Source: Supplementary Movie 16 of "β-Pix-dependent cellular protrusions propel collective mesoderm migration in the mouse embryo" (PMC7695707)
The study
The authors image living mouse embryos at about E7.5 and ask what β-Pix (Arhgef7), an activator of Rac1 and Cdc42, does in migrating mesoderm cells. They compare wild-type embryos with embryos lacking β-Pix in the epiblast and its derivatives.

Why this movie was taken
It is the wild-type case in the analysis of cell orientation within the mesodermal wings. Cells carried membrane-GFP and were filmed live by confocal microscopy in sagittal sections. The movie shows not raw fluorescence but 3D surfaces made by hand-drawing each cell's outline. Each colour appears to mark a cell; it is not a reporter. The sphere is the cell's centre of mass and the straight line its longest axis. Unoutlined tissue is not shown. The first frame appears to overlay axes and centres from many time points (our reading). Methods describe 5 min intervals and about 1 h of observation for this analysis; this file's exact timing is not stated. No clock, scale bar or embryo directions are visible in the frames supplied.

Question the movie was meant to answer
How are the longest axes of neighbouring mesoderm cells oriented relative to each other, and how does this change over time?

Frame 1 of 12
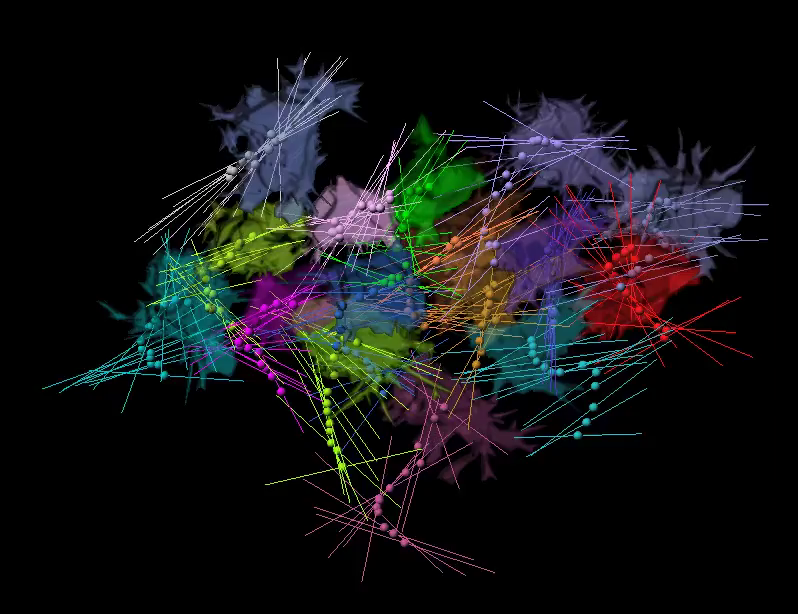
Mesoderm cells in these wild-type wings are migrating as a loose mesenchymal population. At gastrulation, epiblast cells leave the epithelium at the primitive streak and, as mesoderm, spread between the epiblast and visceral endoderm. In migrating cells generally, Rac1 drives branched-actin protrusion and Cdc42 helps set polarity. β-Pix activates both, so this embryo gives the baseline for asking whether its loss disturbs how neighbours orient.

The sixteen outlined cells have irregular bodies bearing many thin, pointed processes, most conspicuous where they border undrawn space. Those gaps are not empty: the companion Supplementary Movie 14, which shows most of these same cells over the raw membrane signal, has other membrane-labelled cells packed into them. Inner cells lie close together or overlap in projection, so contacts are plausible but not proven by these hand-drawn surfaces.

If the overlay does pool time points, most cells travel about a cell diameter, many along roughly similar paths, though embryo drift or growth could add a shared component. Several cells keep their long axes within a narrow fan, while at least one near the edge of the group has axes radiating in nearly all directions, as expected if it repeatedly reshapes or is nearly round. Neighbours therefore share only partial alignment. The axis gives elongation, not which end leads.

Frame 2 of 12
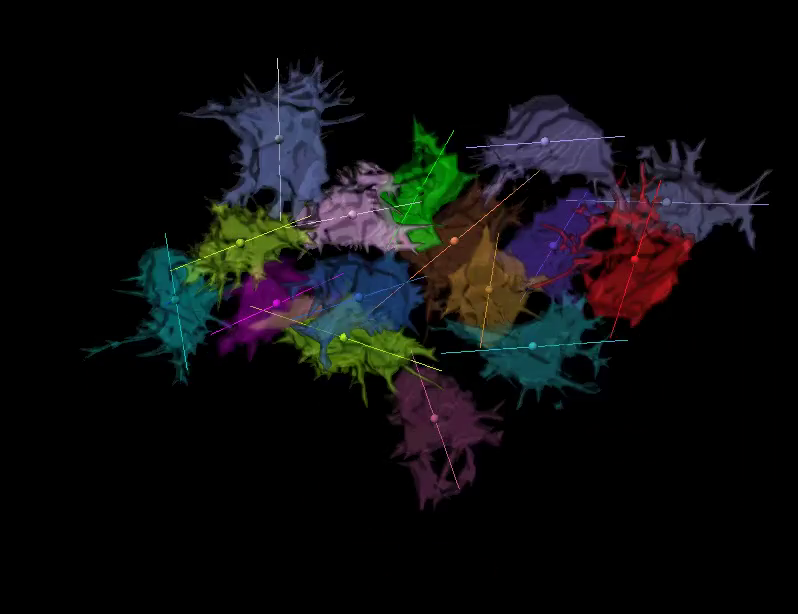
The mesoderm cells show partial rather than tissue-wide alignment here. With one axis per cell, four adjacent inner cells lie within roughly 15 degrees of each other, and three cells on the far side of the group lie near the same direction, so the bias is not confined to direct neighbours. The cell just below the inner four tilts the opposite way, while several edge cells and one inner row cell stand steeply across it. Contact, crowding or common matrix might each contribute, but this view cannot separate these. These single axes and centres match members of the earlier fans and tracks, supporting the pooled-overlay reading.

The cell bodies have barely moved, yet their outlines differ. The large cell at the far side sends long, branched processes over its slender neighbour, and the lowest cell extends processes into undrawn space. Probably actin turnover is remodelling protrusions faster than bodies move, although the interval is unknown and hand-drawing adds variation. An inner cell's blunt extension overlaps the cell below, so contact is possible but unproven.

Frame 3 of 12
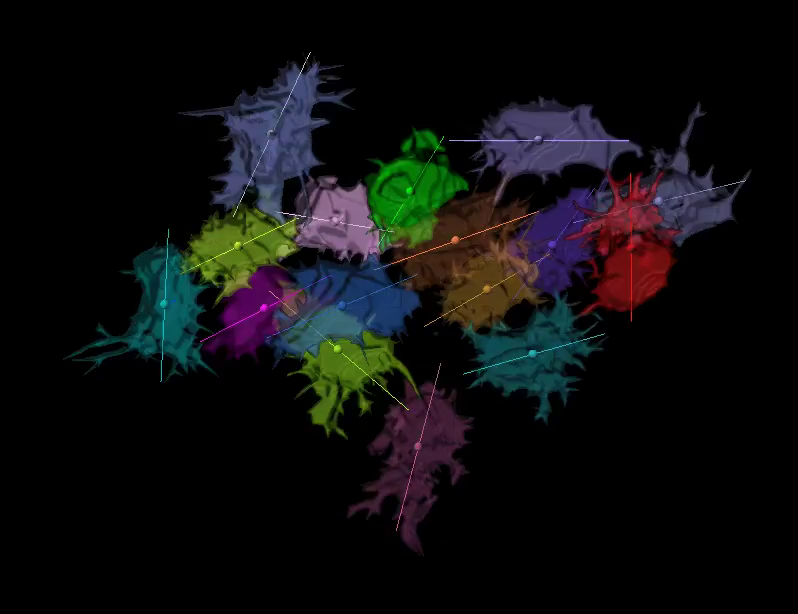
The inner mesoderm cells now share an axis across more of the group, though membership is changing. Three of the four earlier aligned neighbours keep their tilt, and two cells farther along the row swing to within about 10 degrees of it, one of them by about 50 degrees and the other by about 20. The fourth turns away, and the cell below the row tilts further against it. Alignment thus seems to be continually gained and lost, perhaps through contact or crowding. In compact cells, a small change in protrusion can swing the axis, so these turns need not be whole-cell rotations.

The lowest cell moves farthest, away from the group, and its axis swings by about 35 degrees. The cell above it gathers into a rounder body with thicker, branched processes into undrawn space; one slender process still reaches the departing cell's edge, a possible but unproven contact. Several inner cells shift slightly together while others hold position, arguing against drift alone. Actin remodelling probably underlies these shape changes.

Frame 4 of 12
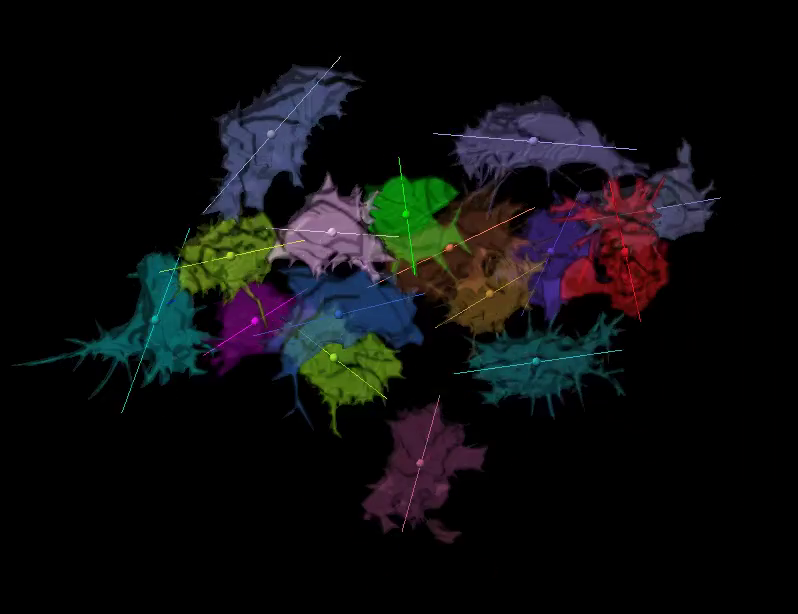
The inner mesoderm cells keep their shared tilt, but it loosens: five of them lay within about 10 degrees of each other and now span about 20. A bias that lasts while individual axes drift suggests a weak influence, perhaps crowding or shared matrix, rather than rigid coupling.

The upper-middle cell changes most. It loses its outward knob, its centre shifts inward, its axis swings nearly 40 degrees across its neighbours', and pointed processes now overlie the adjacent inner cell. It is probably retracting one side while protruding on the other, as actin remodelling allows, though contact remains unproven.

The cell just above the departing lowest cell pulls in most of its branches, including the slender one that reached that cell's edge. Any contact there was brief, and the lowest cell continues away with its axis unchanged. The side cell extends its outward process much farther into undrawn space while its body shifts only slightly, so protrusion again outpaces body movement.

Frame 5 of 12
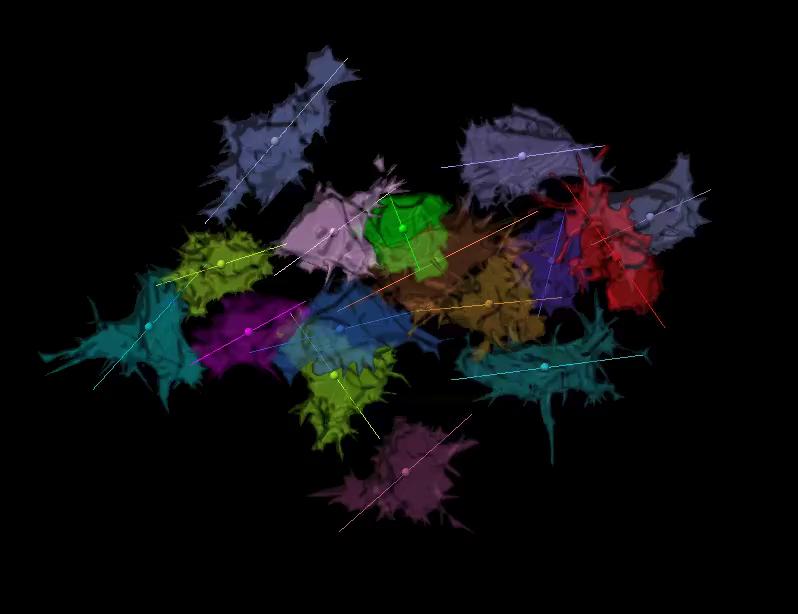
Alignment spreads through the mesoderm group without becoming uniform. Five cells turn toward the shared tilt: the side cell and the lowest cell from steep axes (about 22 and 33 degrees), the cell left of the upper-middle cell by nearly 40, and two upper cells at the far side by smaller amounts. Twelve of sixteen axes now fall within a 45-degree range, more than randomly oriented cells would usually give, but the cell below the row tilts further against it, and a few others still stand steeply across it. Because the agreeing cells lie at both flanks, while opposing cells sit right beside aligned ones, a weak bias across the whole group fits better than neighbours steering each other.

The upper-middle cell loses its pointed processes within one interval but keeps a blunt lobe over its neighbour, so those spikes were brief. The side cell's long process shortens, while the cell at the lower far side sends out a new slender one with its axis unchanged. Probably fast actin turnover lets cells extend and withdraw processes without committing their bodies; whether the processes sense neighbours is unproven.

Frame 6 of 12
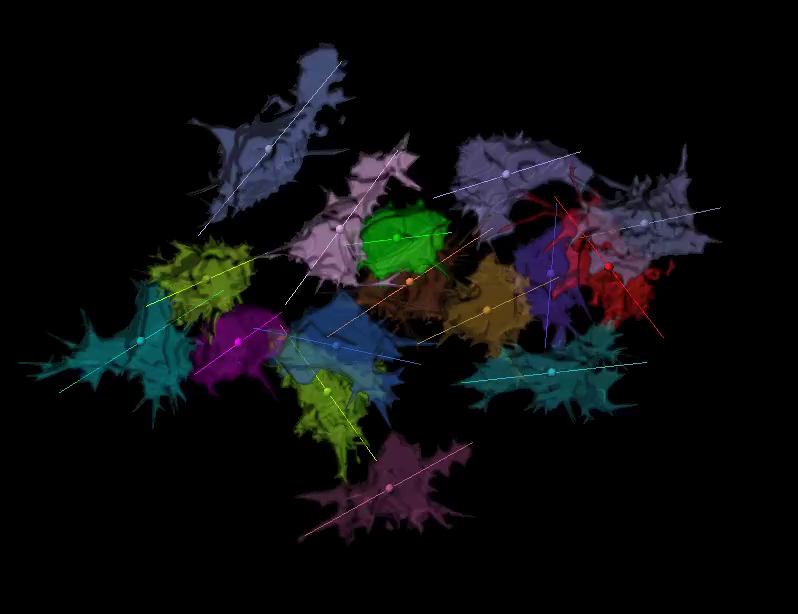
The mesoderm cells keep their shared bias while exchanging members, so alignment looks like a changing balance rather than a fixed arrangement. The upper-middle cell withdraws the blunt lobe overlying its inner neighbour, becomes compact, and its axis swings about 75 degrees into the common range. The inner cell it had overlapped also shortens. Meanwhile the broad inner cell beside the row, previously aligned, turns about 25 degrees away as it spreads further over the cell below, whose own opposing axis holds.

The cell left of the upper-middle cell pushes a broad, branched extension into undrawn space and steepens by nearly 20 degrees. Probably Rac1-driven actin assembly builds such extensions while others retract; the lower far-side cell's slender process is already gone.

Most centres shift modestly in a similar direction, which fits shared migration but also embryo drift or growth. Two cells move differently, so any drift is not the whole explanation.

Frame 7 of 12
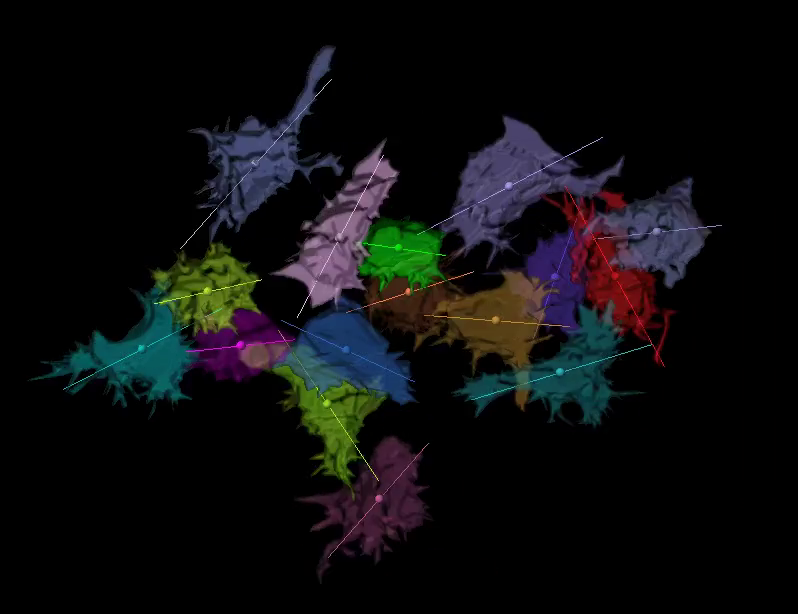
The mesoderm cells keep their partial alignment while its direction shifts. Five inner cells, namely the upper-middle cell and the row cells on either side of and beneath it, turn the same way by about 11 to 30 degrees yet still fit within about 25 degrees. The broad inner cell also turns this way, though that carries it further from the others. Rotation of the whole embryo would not explain this, because the lowest cell and several outer cells turn oppositely. Neighbours may be responding to shared contact, crowding or matrix, but in compact cells small shape changes can also swing the axis.

The row cell between the upper-middle pair and the far-side cells spreads and extends a narrow process across the lower far-side cell, while the upper-middle cell puts short spikes over the inner cell beneath it; contact remains unproven. The branched extension left of the upper-middle cell condenses into a spindle, and the cell steepens slightly. Probably actin remodelling drives both extension and withdrawal. Most bodies again shift modestly together, so drift or growth may contribute.

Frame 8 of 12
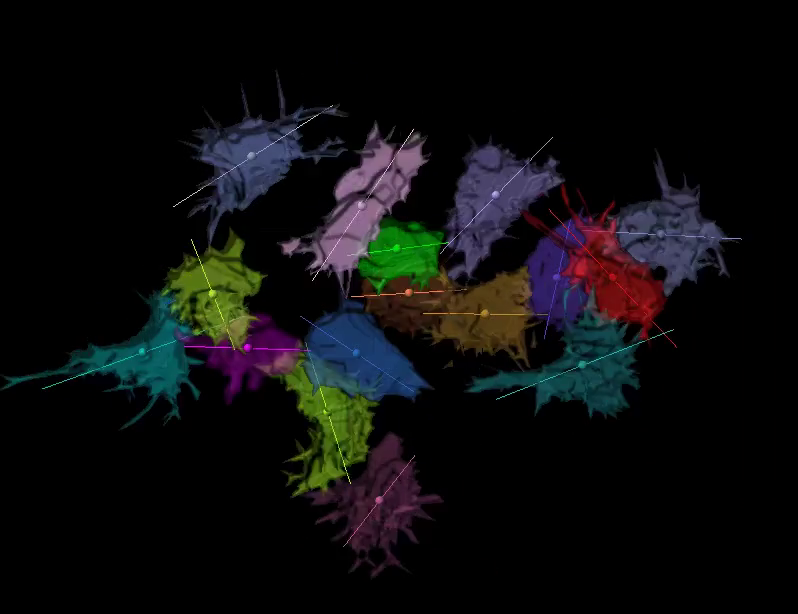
Some mesoderm cells align more tightly while the bias across the whole group weakens. The upper-middle cell, the two row cells beneath and beside it, and the inner cell next to the side cell now lie within about 10 degrees, where they spanned about 25. They get there by turning in opposite directions, so embryo rotation cannot explain it. The last of these is separated from the other three by the broad inner cell, whose axis crosses theirs, so contact within the four cannot be the whole cause; near-compact cells also swing easily. The cell beside the side cell swings about 80 degrees out of this range with its centre almost still, gaining a lobe over its inner neighbour, which suggests reshaping rather than turning. The broad inner cell and the one below it tilt further away, and only half of all axes now fit any 45-degree range.

The spindle-shaped cell left of the upper-middle cell moves furthest, about 9 µm roughly along its long axis, its leading end broadening into lobes. Here elongation does match travel. Elsewhere, the row cell withdraws its narrow process, the upper cell above the row its broad arm, and the outermost upper cell its single long arm, replaced by thin spikes as its axis turns 16 degrees. The side cell re-extends outward, so actin remodelling probably continues.

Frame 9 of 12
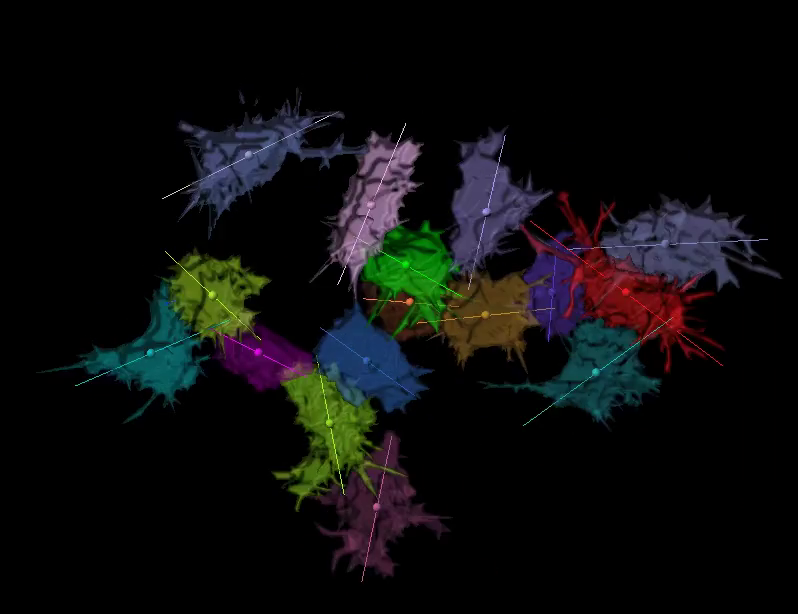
The mesoderm cells regroup: the tight inner alignment splits, and part of it reforms around a former outlier. The upper-middle cell and the inner cell next to the side cell turn about 35 and 25 degrees, bringing them within roughly 10 degrees of the broad inner cell, whose axis hardly changes. The cell beside the side cell swings about 25 degrees back toward them as its lobe withdraws. The two row cells beneath and beside the upper-middle cell keep the old tilt. The lowest and several upper and far-side cells turn oppositely, so embryo rotation is not the cause. With these opposing turns the group as a whole has almost no common direction: only seven of sixteen axes fit any 45-degree range, about what chance would give.

The upper-middle cell moves over the cell beneath it and puts several long spikes across it, so contact is plausible but unproven. A far-side cell grows branched processes at both ends, whereas the side cell's outward process shortens again. Probably actin assembly and local withdrawal continue together, reshaping these compact cells and swinging their axes.

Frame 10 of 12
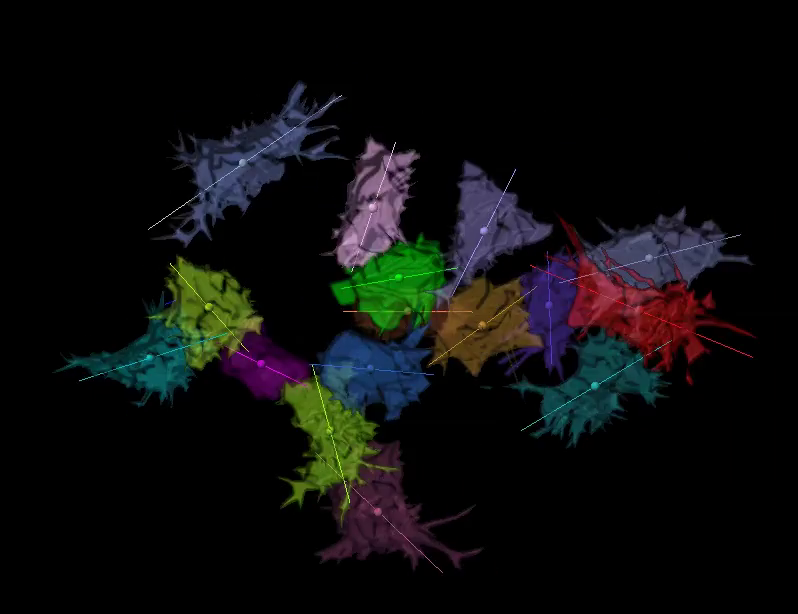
The mesoderm cells exchange alignment partners again. The broad inner cell turns about 30 degrees and the upper-middle cell nearly 40, so these two and the cell beneath the latter now lie within about 15 degrees. The inner cell next to the side cell holds its axis and is left outside this trio, while the row cell beside the trio turns about 30 degrees away. Last interval's grouping was therefore brief. Two outer cells turn the opposite way, so embryo rotation cannot explain this; changing contacts or crowding might.

The upper-middle cell loses the long spikes overlying its neighbour and gains a blunt lobe on the opposite side, so any contact through those spikes was short-lived. The broad inner cell extends a pointed arm toward the same neighbour. The lowest cell spreads long processes to one side and its axis swings about 60 degrees although its centre barely moves. Reshaping, probably through local actin assembly and withdrawal, thus reorients the axis without carrying the body along.

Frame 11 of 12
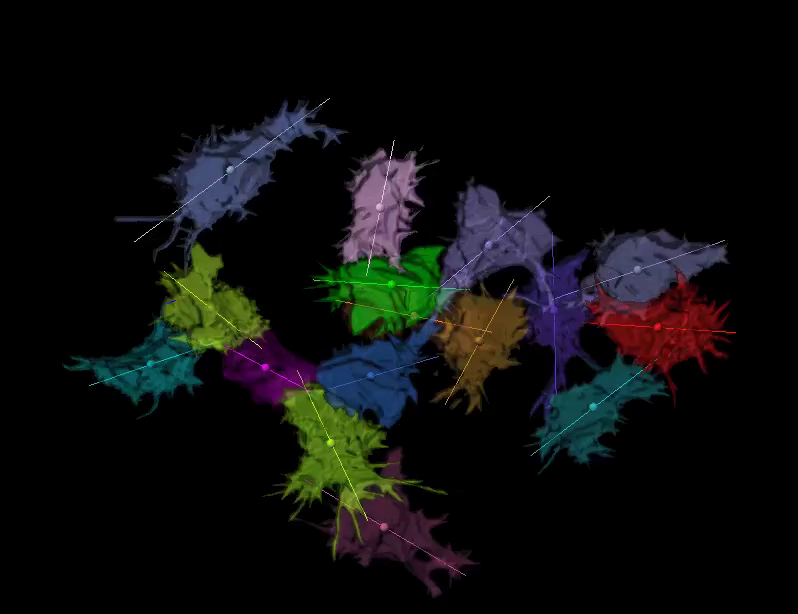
The mesoderm cells split the central trio, leaving a pair. The upper-middle cell and the one beneath it turn together by about 12 to 15 degrees and stay within 10 degrees of each other, but the broad inner cell turns about 20 degrees the opposite way. The row cell beside them swings a further 25 degrees away. On the flank, the cell beside the side cell and its inner neighbour close from about 20 to 10 degrees apart, so some pairs hold while others part. The opposing turns rule out embryo rotation as the sole cause.

Cells also reach over their neighbours. The upper cell above the row sends a long, curved process onto the steep cell next along, which itself stretches a narrow extension to the edge of the lower far-side cell. The cell below the row spreads slender processes over the lowest cell. Contact is plausible but unproven. Meanwhile the far-side row cell withdraws its long spikes and becomes compact. Actin assembly and withdrawal probably drive these changes, which outpace the modest, mostly shared shift of the cell bodies.

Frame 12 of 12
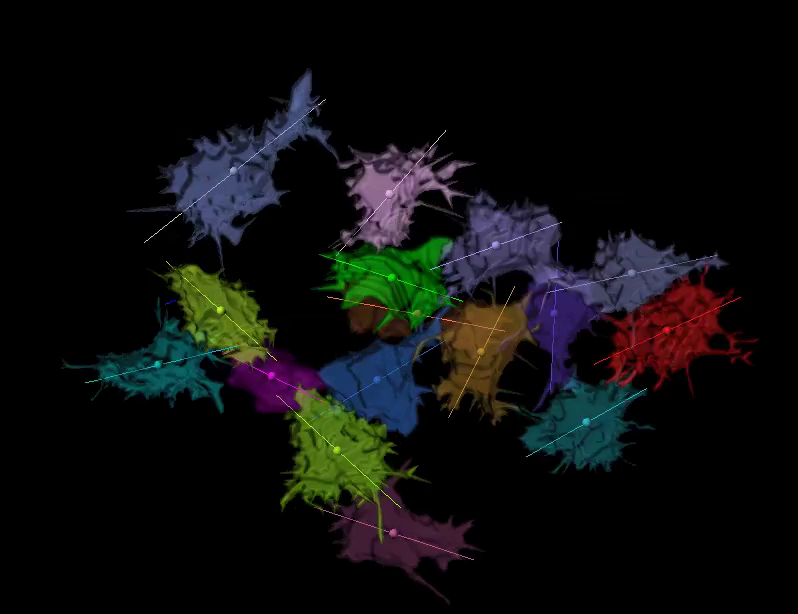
The mesoderm cells end with two directions of alignment at an angle to each other. On the far side, the upper cell above the row, the upper far-side cell, the far-side row cell and the lower far-side cell converge from spanning about 40 degrees to about 17, partly by turning in opposite directions. On the other flank, the cell below the row swings about 20 degrees to match the cell beside the side cell, near the inner cell between them. These are not sealed neighbourhoods: the slender far-side cell stands steeply amid the first patch, while the side cell, on the opposite flank, shares its tilt. The upper-middle pair stays within 10 degrees, while the broad inner cell turns further across it.

Protrusions keep turning over. The upper cell's curved process shortens as its body compacts, and the cell below the row loses most of its slender processes, though each still has one process overlying its neighbour. The far-side row cell regrows long spikes, and the cell above the upper-middle cell branches on one side as its axis turns 30 degrees. Probably actin remodelling, with changing contacts or crowding, leaves wild-type neighbours only partly and transiently aligned; how β-Pix contributes needs the mutant comparison.

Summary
The wild-type mesoderm cells behave as a loose mesenchyme in which protrusions, axes and alignment partners change faster than cell bodies move. Frame 1 shows the first surfaces with axes from all time points, apparently including one after frame 12; thirteen points 5 min apart would make the stated hour, though timing is not given.

A shared tilt spreads through the inner cells in frames 2–3, loosens among them in frame 4, and in frames 5–6 takes in eleven or twelve of sixteen axes within 45 degrees. It then weakens: frame 8 has a tight inner subgroup but less overall order, and frame 9 almost none. Frames 10–12 re-form pairs and patches, with partial recovery.

Cells move a median of about 18 µm net between frames 2 and 12, roughly a cell diameter, mostly in a similar direction. In the companion Supplementary Movie 14, which shows most of these same cells, part of the embryo's border shifts much less, though other undrawn tissue moves too. Drift alone is unlikely, but growth may add. Spikes, lobes and long processes mostly come and go within one or two frames. Mouse embryonic mesoderm migration depends on Rac1 (PMC6450669), but nothing here reports it, and thin spikes could use other actin regulators.

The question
Partly. Longest axes share a weak, changing bias across the group rather than a tight match between neighbours. Subgroups of two to five cells lie within about 10–25 degrees, but cells standing steeply across them persist alongside. Over frames 2–12, nearby cells (centres within about 25 µm) differ by 43 degrees on average and more distant ones by 42, close to the 45 expected of random axes. So the picked-out groups do not show that proximity aligns cells. The group-wide bias in frames 5–6 is stronger than fewer than one in a hundred random sets would give; in frame 9 it is indistinguishable from chance. Opposing turns mean embryo rotation alone cannot explain the changes.

These angles are projected, cells are few and sometimes nearly round, and outlines are hand-drawn. The movie does not reveal β-Pix's role, which needs the mutant and pairwise angles measured in 3D.

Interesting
First, the cell above the upper-middle cell travels against the general shift. It becomes a spindle and moves about 9 µm along its axis from frame 7 to 8, then shifts little along that axis while still elongated, and branches as it compacts by frame 12. It may switch between directed and exploratory states; mouse mesoderm cells elsewhere send projections in several directions before the body moves (PMC6450669). The movement is fairly certain, the states speculative. Long tracking with a Rac1 activity sensor and drift correction could test this.

Second, one slender far-side cell keeps a steep axis in every frame from 2 to 12, drifting within about 40 degrees while neighbours reorient around it, and ends across the far-side patch. Its polarity may be stabilised, or it may be wedged between cells. Confidence is moderate. Polarity markers and ablation of a neighbour could separate these.

Third, processes overlying neighbours often withdraw within a frame or two, as in the upper-middle cell in frames 4–6 and 9–10, though some overlaps remain in frame 12. Contact might trigger retraction of single processes, but overlap may be only projection, free processes also retract, and most colliding mouse mesoderm cells stayed in contact in other work (PMC6450669). Confidence is low. Mosaic two-colour membranes with faster 3D imaging could compare process lifetimes with and without contact.

